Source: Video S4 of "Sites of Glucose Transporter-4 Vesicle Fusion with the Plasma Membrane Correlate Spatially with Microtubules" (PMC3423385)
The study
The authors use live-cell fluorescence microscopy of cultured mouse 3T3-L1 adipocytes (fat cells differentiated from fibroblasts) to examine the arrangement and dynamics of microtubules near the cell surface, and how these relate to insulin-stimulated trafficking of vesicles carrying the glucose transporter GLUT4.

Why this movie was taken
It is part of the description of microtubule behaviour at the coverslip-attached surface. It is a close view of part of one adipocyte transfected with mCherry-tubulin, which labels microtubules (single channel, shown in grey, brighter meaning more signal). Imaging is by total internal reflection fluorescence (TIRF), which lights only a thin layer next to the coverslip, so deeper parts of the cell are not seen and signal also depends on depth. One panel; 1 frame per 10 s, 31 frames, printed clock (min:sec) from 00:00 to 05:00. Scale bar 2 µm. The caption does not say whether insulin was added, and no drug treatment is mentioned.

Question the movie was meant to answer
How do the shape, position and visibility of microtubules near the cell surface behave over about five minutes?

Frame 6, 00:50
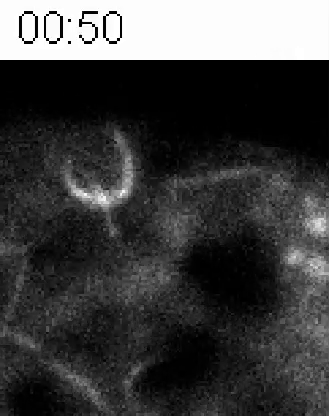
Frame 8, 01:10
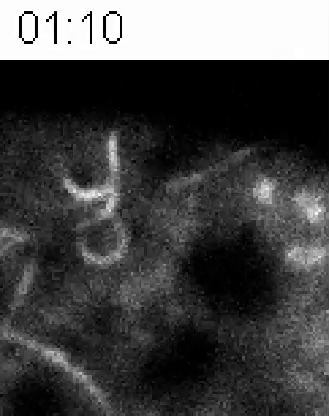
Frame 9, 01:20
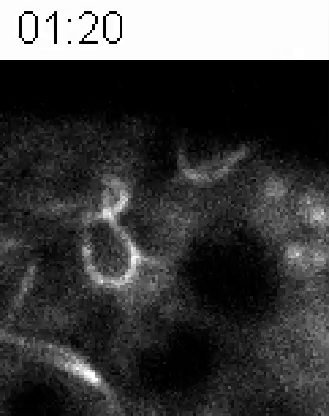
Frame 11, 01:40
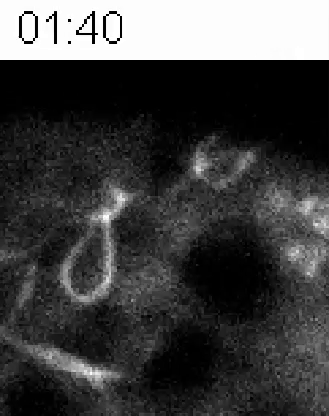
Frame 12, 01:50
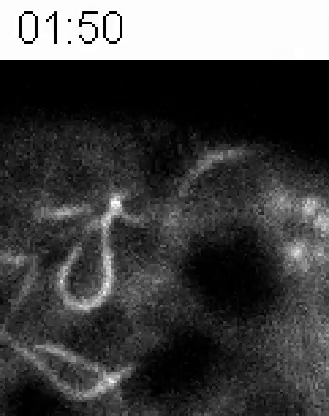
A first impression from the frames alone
The pin may be a crossing with a second microtubule running roughly parallel to the cell edge. Seen: at 00:40 the margin filament appears to reach the base of the hook. From 01:20 to 01:50, and again at 02:50, a faint rod lies on one side of the crossing. From 01:50 to 02:40 a short branch lies on the other side. At 01:50 rod and branch are roughly in line through or close to the stem. At 03:10 the branch points toward the straight filament between the margin and the droplet. Inference: these pieces may be one faint microtubule weaving in and out of the TIRF layer, and the looped microtubule is held or slid where it crosses it. A microtubule-microtubule contact (crosslinker, kinesin or dynein between filaments) is an alternative to the cortical anchor favoured in the notes. The pieces are faint and never all visible at once.

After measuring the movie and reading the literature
Faint side pieces beside a looped microtubule's pin
Faint bits of microtubule flank the fixed spot where one looping microtubule is held in a fat cell, but they lined up with each other in only 1 of 14 frames, and the spot stayed put in 9 of 9 later frames with neither bit in view, so a second microtubule acting as the pin is not shown.

What holds a microtubule in place while it throws loops near the surface of a fat cell? The first reader suggested that the fixed spot in this movie is a crossing with a second, faint microtubule running along the cell edge. Depth and filament identity, which would decide this, cannot be tested in one single-colour TIRF movie, and the tests that can be run mostly go against it. All counts concern one pin in one cell.

The pieces are real. A rod to the left is convincing in 7 frames between 01:20 and 02:50; a branch to the right is above blank cytoplasm from 01:50 to 03:30, strongest at 03:10 and 03:30. Drift is below a pixel. The margin filament reaches the hook at 00:40 and the branch at 03:10, 2 of 8 usable frames.

They seldom form one line. Averaged frames show no through-line above blank patches, while the crossing in Video S7 shows a strong one. Since a moving filament would blur, I also tested single frames allowing shift and bend. At first 8 of 14 frames passed, against 21 of 21 in S7. Splitting the test showed why: most passes joined the branch to the loop's own left limb, not to the rod. Rod and branch line up in 1 of 14 frames (01:50); limb and branch line up convincingly in 5 of 14 (02:00-02:40).

From 03:40 to 05:00 no line passes through the spot in any of 9 frames, yet the short bright stem is there in 9 of 9. At 03:20 the branch bows into a U joined to the stem, and at 03:30 the two make a V.

I therefore favour, at about 60%, a surface-held segment with the loop's own arms weaving in and out of view; this is inferred. Points against it: the figure-of-eight plus rod at 01:20-01:30 is hard to draw with one filament, the rod is less well explained than the branch, and I found no clear passage of slack from the loop to the right. A second microtubule (about 20%) could be just too deep to see; S7 and, by eye, S5 show that such meetings occur in this cell type.

The paper already calls such points in this movie fixed, 'as if threaded', and reports sliding along a second microtubule in S5, with a kinesin proposed. Figures 3, 4, 5 and S4 do not show this pin. Stationary pinning points are described in kidney cells (PMC4790857). Only the identity of this pin would be new, and it is unproven. Interest is low.

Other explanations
(1) Second microtubule crossing and holding or sliding the loop (the finding), about 20%. For: margin filament reaches the hook base at 00:40 and the branch at 03:10 (2 of 8 usable frames); rod and branch line up at 01:50 (1 of 14); such crossings exist in S7 and S5. Against: 13 of 14 frames lack rod-branch alignment; averages at null level; stem persists in 9 of 9 frames without them. A deeper second filament is not excluded.
(2) Unrelated microtubules passing near the site (rod, branch and margin filament all different), about 20%. For: differing angles and offsets; the margin filament bends and straightens on its own. Against: repeated joining of branch to stem.
(3) Noise, drift or compression: rejected for rod and branch; not excluded for the faint gap at x 150-185.

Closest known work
PMC3423385 (source, opened): fixed threading points in this movie and sliding along a second microtubule in S5; it does not identify the S4 point as a crossing. PMC4790857 'Transient Pinning and Pulling' (opened in part), nearest outside paper: in LLC-PK1 cells bends form as microtubule length is transported towards stationary pinning points, typical lifetime under 1 min, dynein the main driver. Same: a pin with moving excess length. Different: cell type, under the nucleus, bleached marks; the passages I read do not tie pins to crossings. Left as new: only the unproven claim that this pin is a crossing. PMC4736040 (fly kinesin sliding) and PMC11483626 (tracking self-crossing filaments): title/abstract only.

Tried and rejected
Slack transfer from the left loop to the right: no usable anticorrelation. The unsplit two-sided line test (8 of 14) was rejected as evidence for a second filament because most passes used the loop's own limb. Single-frame line fits that locked on to loop or cytoplasm were discarded by eye. Minimal paths in frames 6 and 21 detoured. The first S7 alignment fit was noisy where it caught the adjoining loop and was replaced by checks. Intensity was not used to count filaments because TIRF depth changes it.

